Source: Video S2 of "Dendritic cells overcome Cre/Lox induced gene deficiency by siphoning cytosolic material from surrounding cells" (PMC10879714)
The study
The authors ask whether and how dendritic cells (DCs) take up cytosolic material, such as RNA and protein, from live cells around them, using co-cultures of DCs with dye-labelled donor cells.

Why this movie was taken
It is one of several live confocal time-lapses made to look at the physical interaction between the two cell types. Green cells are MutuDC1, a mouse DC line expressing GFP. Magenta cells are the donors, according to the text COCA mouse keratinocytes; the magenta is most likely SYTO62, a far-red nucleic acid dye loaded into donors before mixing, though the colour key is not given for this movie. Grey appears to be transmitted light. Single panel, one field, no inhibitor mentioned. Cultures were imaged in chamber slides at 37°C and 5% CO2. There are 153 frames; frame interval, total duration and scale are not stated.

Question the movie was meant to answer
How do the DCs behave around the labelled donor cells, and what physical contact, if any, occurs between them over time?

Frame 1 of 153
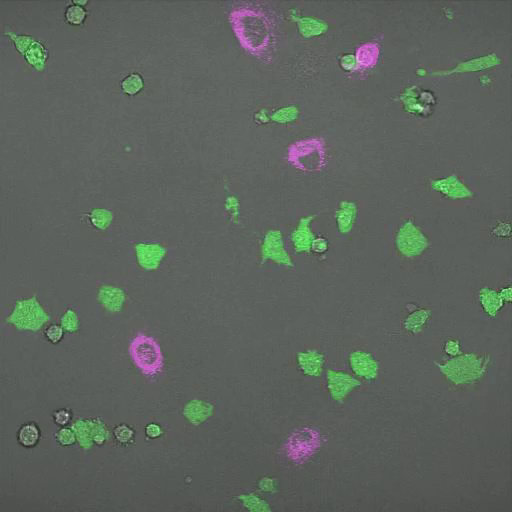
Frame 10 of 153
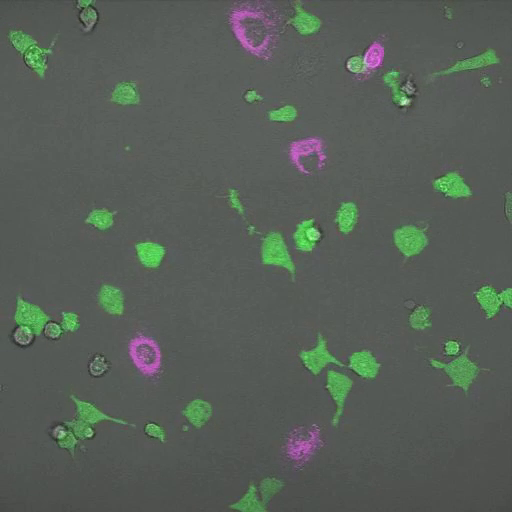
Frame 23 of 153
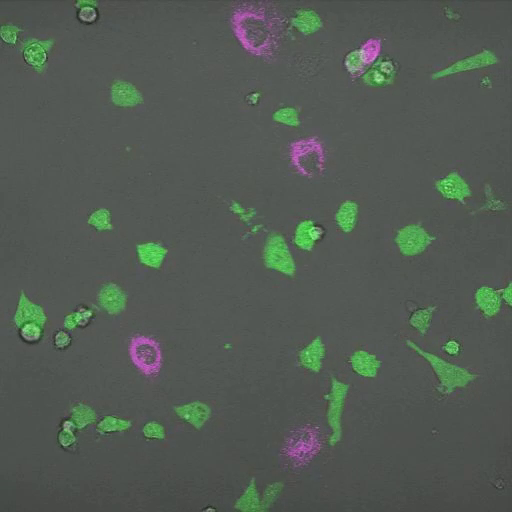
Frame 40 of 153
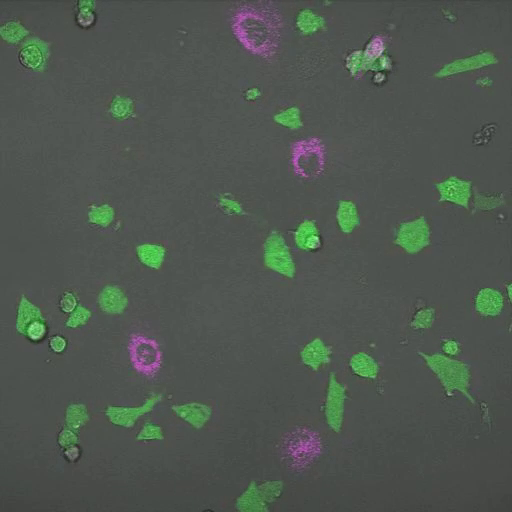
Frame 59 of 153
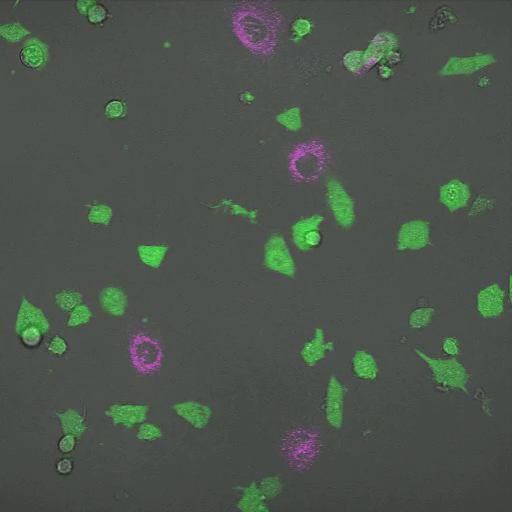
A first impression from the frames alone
One DC at the compact donor carries donor-channel signal through its body for the whole movie. Seen: the rounded partner is already pale and mixed at frame 1. From about frame 76 the attached, elongated GFP-positive piece keeps a pale mixed tone even where it lies clear of the dyed oval, and at frames 139-153 it touches the donor only at a narrow tip. Other DCs in the field, including round refractile ones, stay plain GFP. Inference: this is the best candidate here for donor material inside a DC. The uptake would predate imaging, because no gain is seen. Alternatives are a thin donor sheet over or under it, a DC-donor hybrid, or free dye leaking from a membrane-permeant stain.

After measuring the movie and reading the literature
One immune cell visibly carries its neighbour's dye
In this film one dendritic cell body (1 of 38 followed late in the film) attached to a dye-loaded skin cell shows the dye's colour over most of its area, even where it lies clear of that cell; this fits the dye transfer the paper already reports, but an overlapping layer of skin cell cannot be ruled out.

The film shows dendritic cells (green) with a few dye-loaded keratinocytes (magenta). The first reader proposed that one pale dendritic cell at the compact donor near the top carries donor material. Three tests that claim needs could not be run: raw dye channel, z-stack and undyed donors. What follows is about colour in one focal plane.

The colour is real. In frames 139-153 this body is the only one of 38 tracked green objects with a strong red-blue excess: 17.8 at ten or more pixels from any donor, next highest 8.2. Over frames 85-153 its median is 19.5, other dendritic cells 2.0, with ordinary green. Grey transmitted light cannot shift hue; here the excess comes with loss of green dominance (r -0.83 v -0.30) and lies through the body. That correlation alone is not decisive, since two plain objects reach -0.79 and -0.73. The combined test picks up a cell crossing the central donor and little else (5 of 2358). It is blind to small puncta: it misses the dendritic cell in mmc4 that the paper marks as holding RNA vesicles.

The story of one cell loaded before filming is weaker. The round partner is already mixed at frames 7-29, and this is not bleed from the donor. But a plain green group arrives, and from about frame 33 the outlines fuse. Two lobes differ at frames 60-68 and match by 76. The final body may be one cell or two, so neither 'whole movie' nor 'no gain' is shown.

The likeliest reading, about 60%, is donor dye in or on a dendritic cell after long contact. Evidence against a simple contact rule: eight other donor-contact sites in the field show no sustained signal, and touching cells barely exceed the rest (2.95 v 2.21). Overlap can look the same, as late at the central donor. A hybrid cell and local dye leak stay open; another dye is known to transfer without its supposed cargo. Entry into the cell, RNA as cargo and mechanism are all untested.

The paper already reports the phenomenon. Figure 3C images dye inside green cells after contact, patchy and uneven between cells; flow gives 33.5% positive. Figure S3B plots the rise and S3C shows vesicles. Figure 2 is flow only. Video S2 is captioned only as extended interaction. No other movie gives a clear second case; crowded mmc2 leans that way but is confounded by overlap. What remains new is one example followed in time: sound as a colour measurement, ordinary as biology.

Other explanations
Thin donor layer or second donor fragment above or below: about 18%. For: green over the central donor's left end at frames 146-153 looks equally pale (M 32-35, G 46-60). Against: tone follows the DC outline through large shape changes, with no magenta rim seen. Needs z-stack.

Free dye passing locally at contact: about 12%. For: SYTO dyes are membrane-permeant (established); another dye is known to transfer without its supposed cargo. Against global leak: other DCs lack strong signal. Local leak untested.

DC-donor hybrid: about 7%. For: signals mixed from the start. Against: a separate compact donor persists and GFP is ordinary. Needs nuclear or lineage label.

Transmitted light, colour bleed, compression: about 3%. Against: checks (signal at 10 px or more from donor).

Separate question, one DC or two in the pale body: about even odds; compatible with the main reading.

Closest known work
PMC10879714 (source, opened) is the nearest: same cells, dye and outcome, Fig 3C. All that is left as new is that one example is followed in time; no new biology.
PMC9647004 (same group's perspective, opened in passages): argues for intracellular monitoring and describes time-lapses of LCs extracting mRNA from keratinocytes.
PMC4786427 (opened in passages): contact-dependent cytosolic dye transfer between macrophages, trogocytosis-related; different cells and infection setting.
PMC13030966 (opened in passages): MitoTracker passes to neurons without mitochondria; different dye, the relevant caution.
PMC3484967, PMC4175751: seen in search only, cytosolic or membrane dye transfer with stromal cells.

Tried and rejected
Transmitted-light brightness and colour bleed (rejected). r(M,D) as a stand-alone marker: rejected, plain objects reach -0.79. Fine-scale slope of M on G: ambiguous. Bleaching match with the compact donor: donor too often covered, no conclusion. M/G as proof of no gain: not used, identity broken. A general contact effect in this movie: not found (2.95 v 2.21; 8 other contact sites without sustained signal). Search for SYTO leakage papers returned no relevant test.

